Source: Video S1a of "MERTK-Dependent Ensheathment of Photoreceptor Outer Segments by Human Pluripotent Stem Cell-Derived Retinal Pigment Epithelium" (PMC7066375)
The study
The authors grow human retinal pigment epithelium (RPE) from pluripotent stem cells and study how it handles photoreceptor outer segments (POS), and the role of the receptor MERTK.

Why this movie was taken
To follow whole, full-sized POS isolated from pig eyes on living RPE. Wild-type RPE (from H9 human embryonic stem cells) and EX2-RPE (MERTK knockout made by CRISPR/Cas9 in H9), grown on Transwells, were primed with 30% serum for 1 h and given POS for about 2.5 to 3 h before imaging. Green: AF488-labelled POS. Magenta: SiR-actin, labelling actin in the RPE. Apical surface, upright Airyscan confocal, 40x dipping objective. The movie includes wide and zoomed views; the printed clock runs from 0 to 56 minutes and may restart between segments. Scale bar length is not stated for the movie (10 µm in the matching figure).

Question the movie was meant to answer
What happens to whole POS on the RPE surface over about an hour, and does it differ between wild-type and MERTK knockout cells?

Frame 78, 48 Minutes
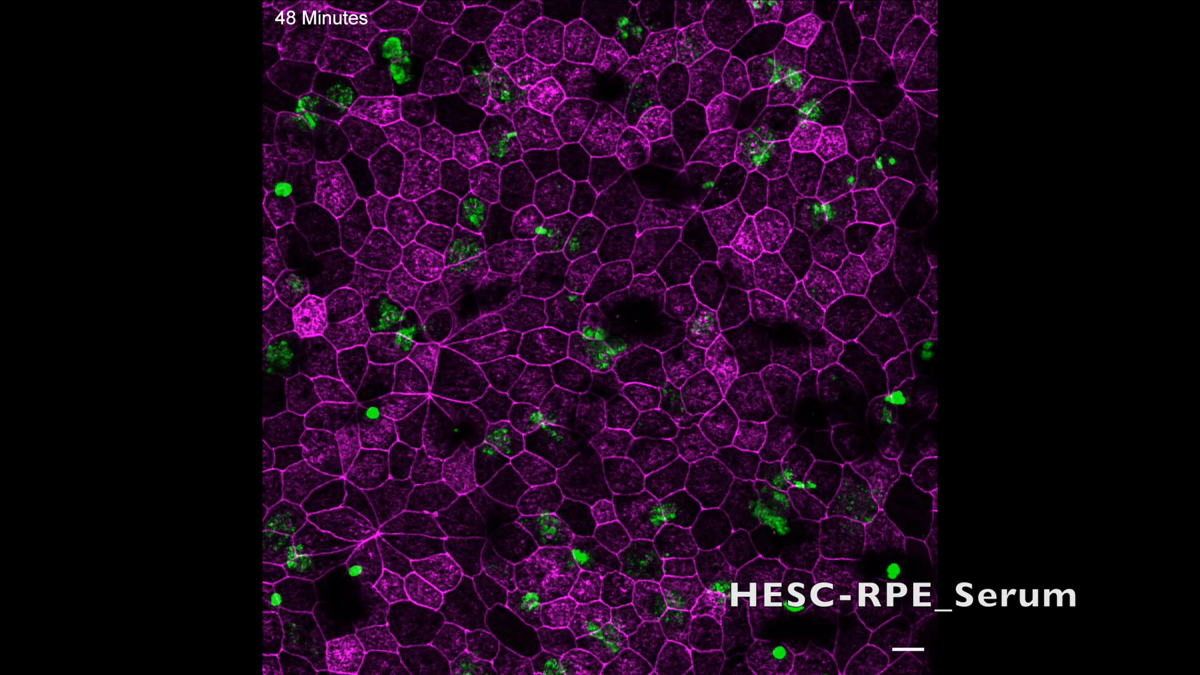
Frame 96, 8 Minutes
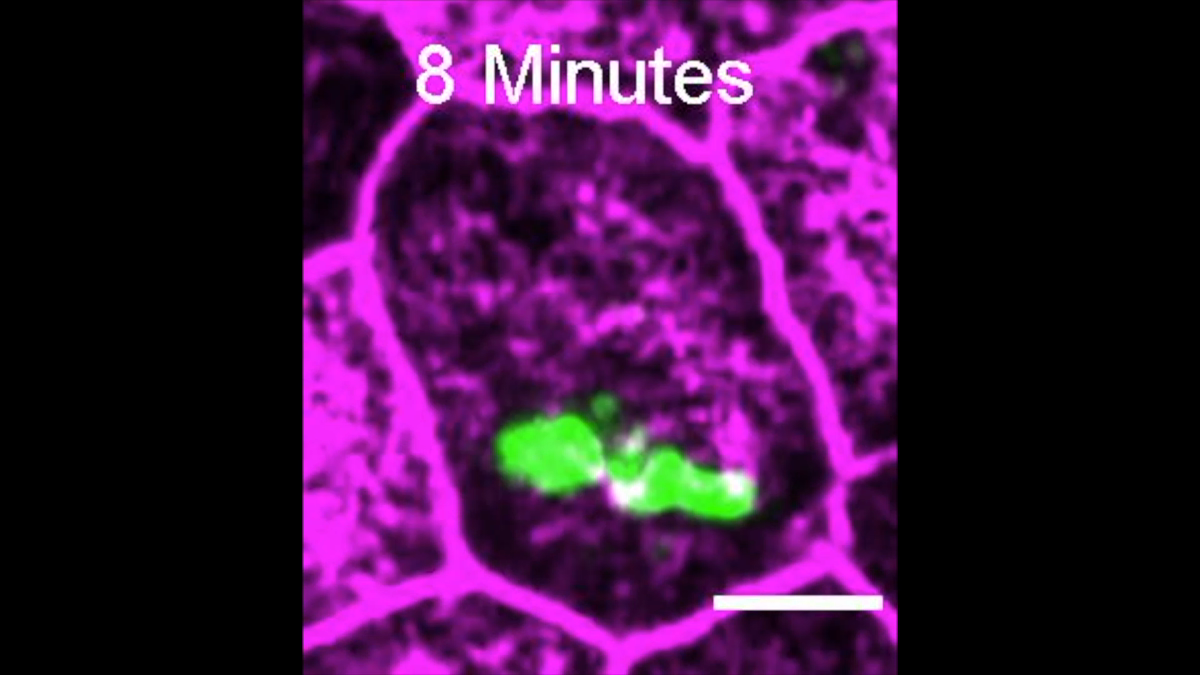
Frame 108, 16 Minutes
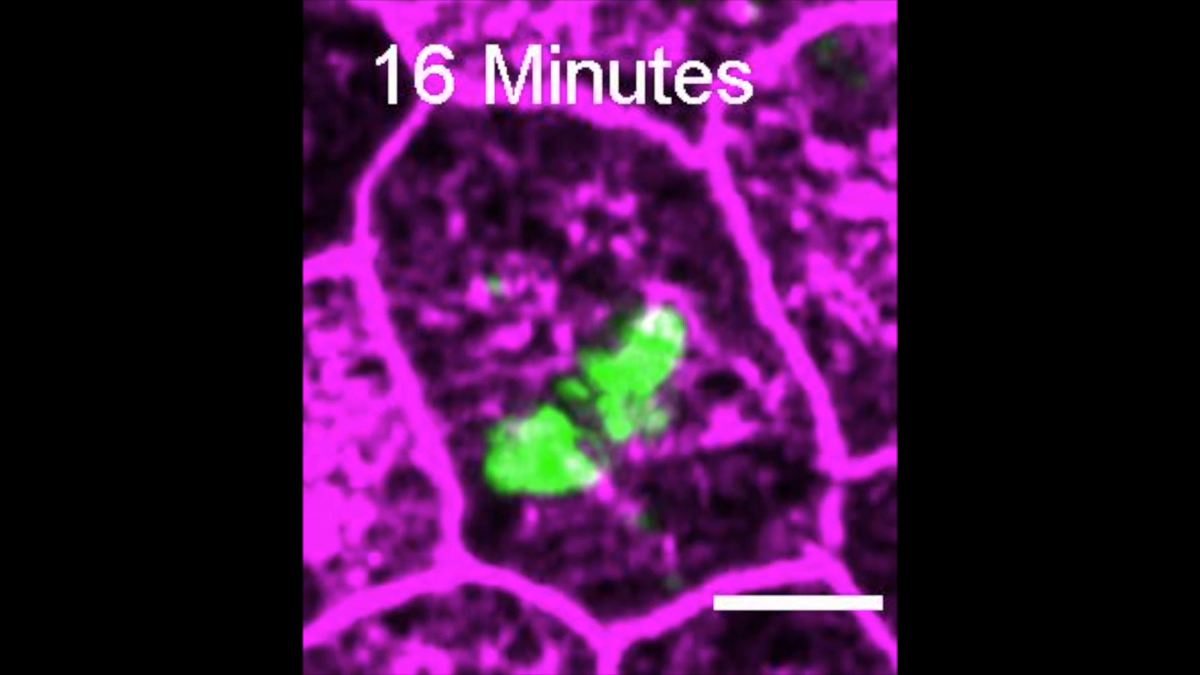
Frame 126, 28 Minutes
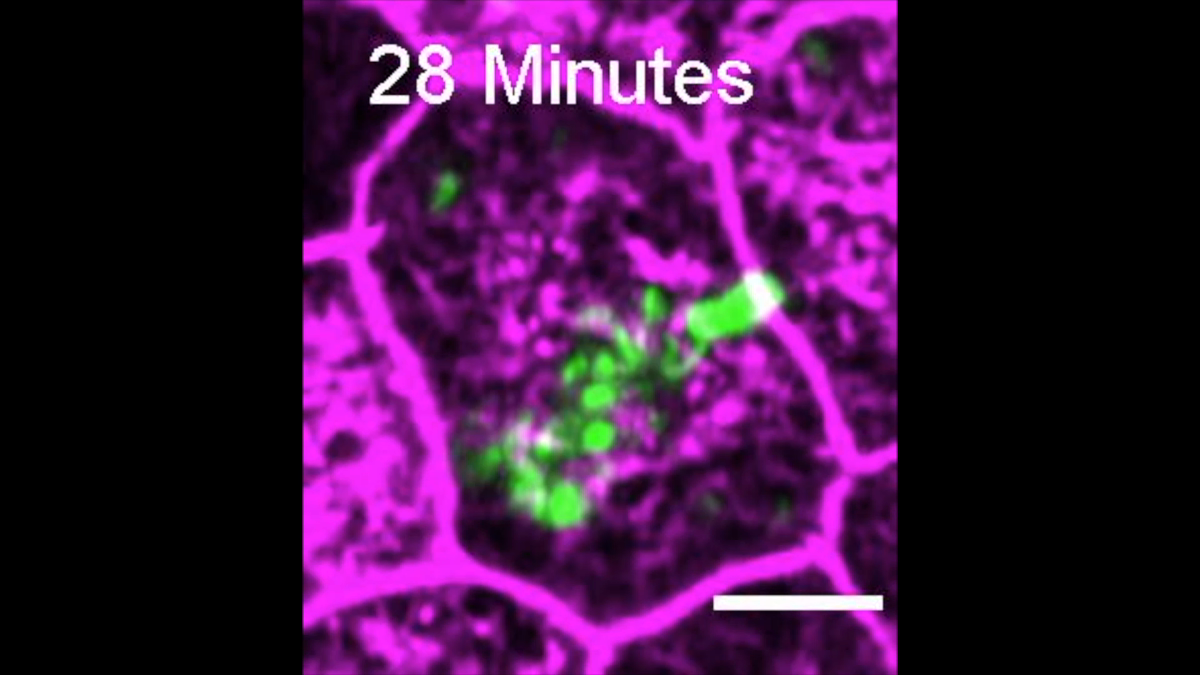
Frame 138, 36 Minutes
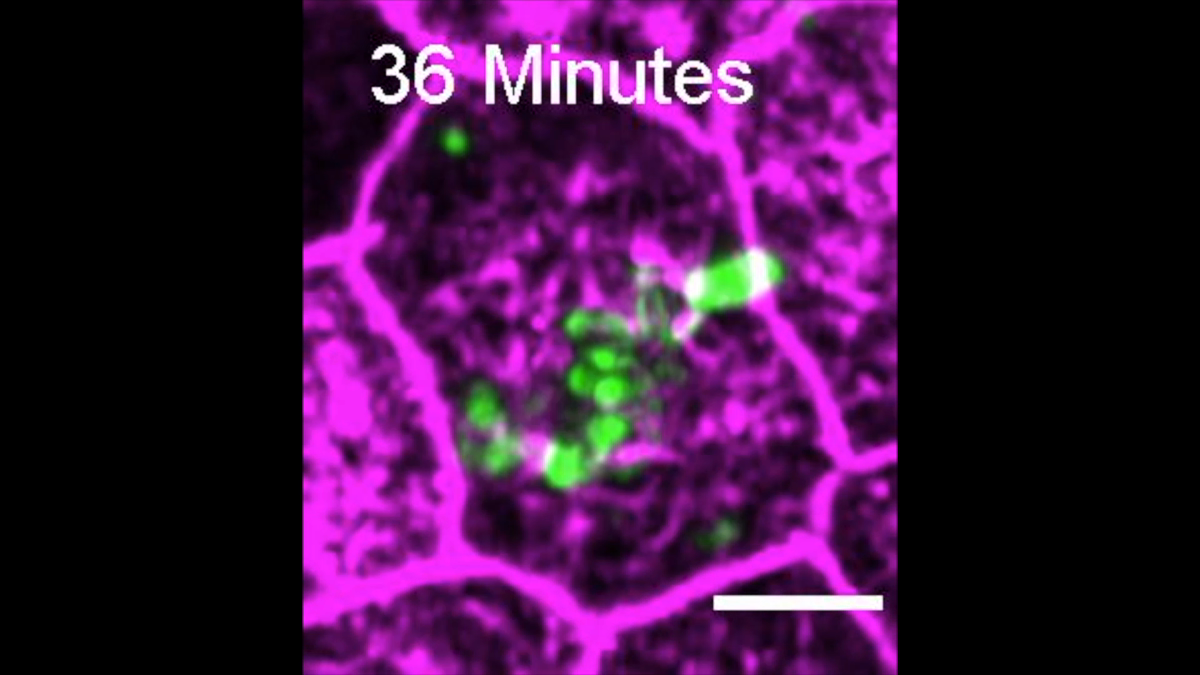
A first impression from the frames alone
One wild-type apex cuts a whole POS once, then shreds most of it at many sites in parallel. Seen: the POS is continuous at 0 min. By 8 min it is two pieces with dense actin at the break and far tip. At 20 min it is frayed with actin threaded between the streaks, and by 28 min most of it is granules and beads except one rod. Known: MERTK drives actin remodelling during POS uptake. Inference: fragmentation may be two processes, a local scission followed by distributed biting by many apical processes. Actin is strongest after the gap opens, so it could be coating new ends instead of cutting. This is one POS.

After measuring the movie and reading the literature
Eye support cell snaps, then shreds, its meal
In a living retinal support cell, a rod-like piece of photoreceptor came apart at one place and its two parts then broke into beads one after the other, leaving one end whole; only one other of the 22 pieces followed in that field did much the same, and what made the first break is unknown.

What could not be tested comes first. With images 4 minutes apart, no membrane marker, and no z-stack, bare-substrate control or inhibitor, the cause of the first break and the cutting role of actin are open. My actin test came out against an excess: the gap is no brighter than random positions in the same cell at 4, 8 or 12 min. The pattern is also uncommon: 2 of 22 compact wild-type detections.

Retinal pigment epithelium (RPE) breaks whole photoreceptor outer segments (POS) before swallowing them. The source paper already reports that wild-type cells do this within 52 minutes and MERTK-knockout cells do not, printing this very POS at 0 and 52 minutes.

The sequence between is real. The crescent is one body at 0 min. A narrow gap is present by 4 min, earlier than the first reader said, and the right piece swings about it before full separation at 12 min. Intact bulk then falls from 97% of POS area at 8 min to 51% at 28 min, while a rod of about 4,000 px persists to 52 min. Green is roughly conserved, so this is not bleaching. The knockout close-up stays one piece, at 0.95-0.98 apart from 0.90 in a focus dip.

Two readings need correcting. Shredding is not simply parallel: the right piece erodes from its broken end while the left is almost untouched until 20 min, so one process spreading from the break fits as well as two. And actin does not date the cut: patches lie at the break and tip at 8 min, but one is already near the future break at 0 min, no brighter than the far end.

I followed 22 wild-type, 24 knockout and 24 MFGE8 detections by eye, unblinded. In wild type, 2 part and then granulate, 2 granulate with no clean break, 1 is ambiguous, 6 are already granular, 1 leaves and 10 change little. Neither control group shows a break-then-granulation, but 2 of 22 against 0 of 48 is not significant, and one knockout POS loosens somewhat. Median area kept is 0.57, 0.84 and 0.82, in line with the paper's plot, though movement affects these.

Electron micrographs in the paper show sheets invading and fragmenting POS, lost without MERTK and restored by rescue. A review reports actin at scission sites and proposes 'nibbling'; its primary source could not be opened. What is left as new is small: an order of events in two POS, with the inward spread measured in one. Fast z-stacks with a membrane marker over many POS would decide.

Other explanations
1. The first break is mechanical: a POS weakened by isolation and -80 C storage, or two touching POS, parted as apical processes move it; only later shredding is cell-driven. For: narrow gap with no actin excess at 4 min, then a large swing; about 20% of POS are fragmented without ensheathment. Against: no such break in 48 control POS, though 2/22 v 0/48 is not significant. About 40% for the first break alone (overlaps with the best explanation).
2. Pieces joined out of plane. For: no z-stack found in the methods passages. Against: the pieces rotate independently and are not seen to rejoin. About 10%.
3. Actin coats new ends rather than cutting. Cannot be separated: actin near the break before and after it. About 50/50.
4. Bleaching, drift or display artefact. Against: green roughly conserved, rod unchanged, EX2 intact. Under 3%.
5. The remnant is protected by the cell border. For: both break-then-granulate POS. Against: two POS that straddle borders granulate. About 20%.

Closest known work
Nearest opened: PMC7066375 (source): same POS, fragmentation and MERTK dependence already reported; left as new is only the order of events, in 2 of 22 detections.
PMC11662155 (Zihni review; opened): proposes 'nibbling'/trogocytosis, reports actin enriched at scission sites from Umapathy 2023, and cites the source for ensheathment-led fragmentation.
PMC10089248 (Umapathy 2023; NOT opened, not in the open collection): per that review, live imaging shows the RPE severs outer-segment tips; whether it shows serial fragmentation is unchecked.
PMC8394172 (opened): F-actin cups beneath bound POS need MERTK ligation; fixed actin staining, no POS shredding in the passages read.
PMC7724476 (opened): cites fragmentation only.

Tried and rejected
'Actin marks the cut': no consistent excess in gap or edge. The test is weak: it also gave no excess at most late times when white rod ends are visible, so it does not prove absence. 'Parallel shredding along the whole length': the right piece erodes before the left. 'Border protects the remnant': two counter-examples. Counts of POS losing over half their area at a fixed place (35% wild type, 17% EX2, 24% MFGE8) are not used as fragmentation rates, because POS that move or leave inflate them, e.g. row 6 vanishes whole. Scoring a check, wild-type rows: break then granulation 8, 10; gradual granulation 2, 5; ambiguous loosening 0; left the field of view 6; already granular 3, 7, 13, 16, 20, 21; little change 1, 4, 9, 11, 12, 14, 15, 17, 18, 19. Rows 12 and 19 are neighbours in one cluster, so the independent number is slightly lower. Against: EX2 row 4 also loosens somewhat.

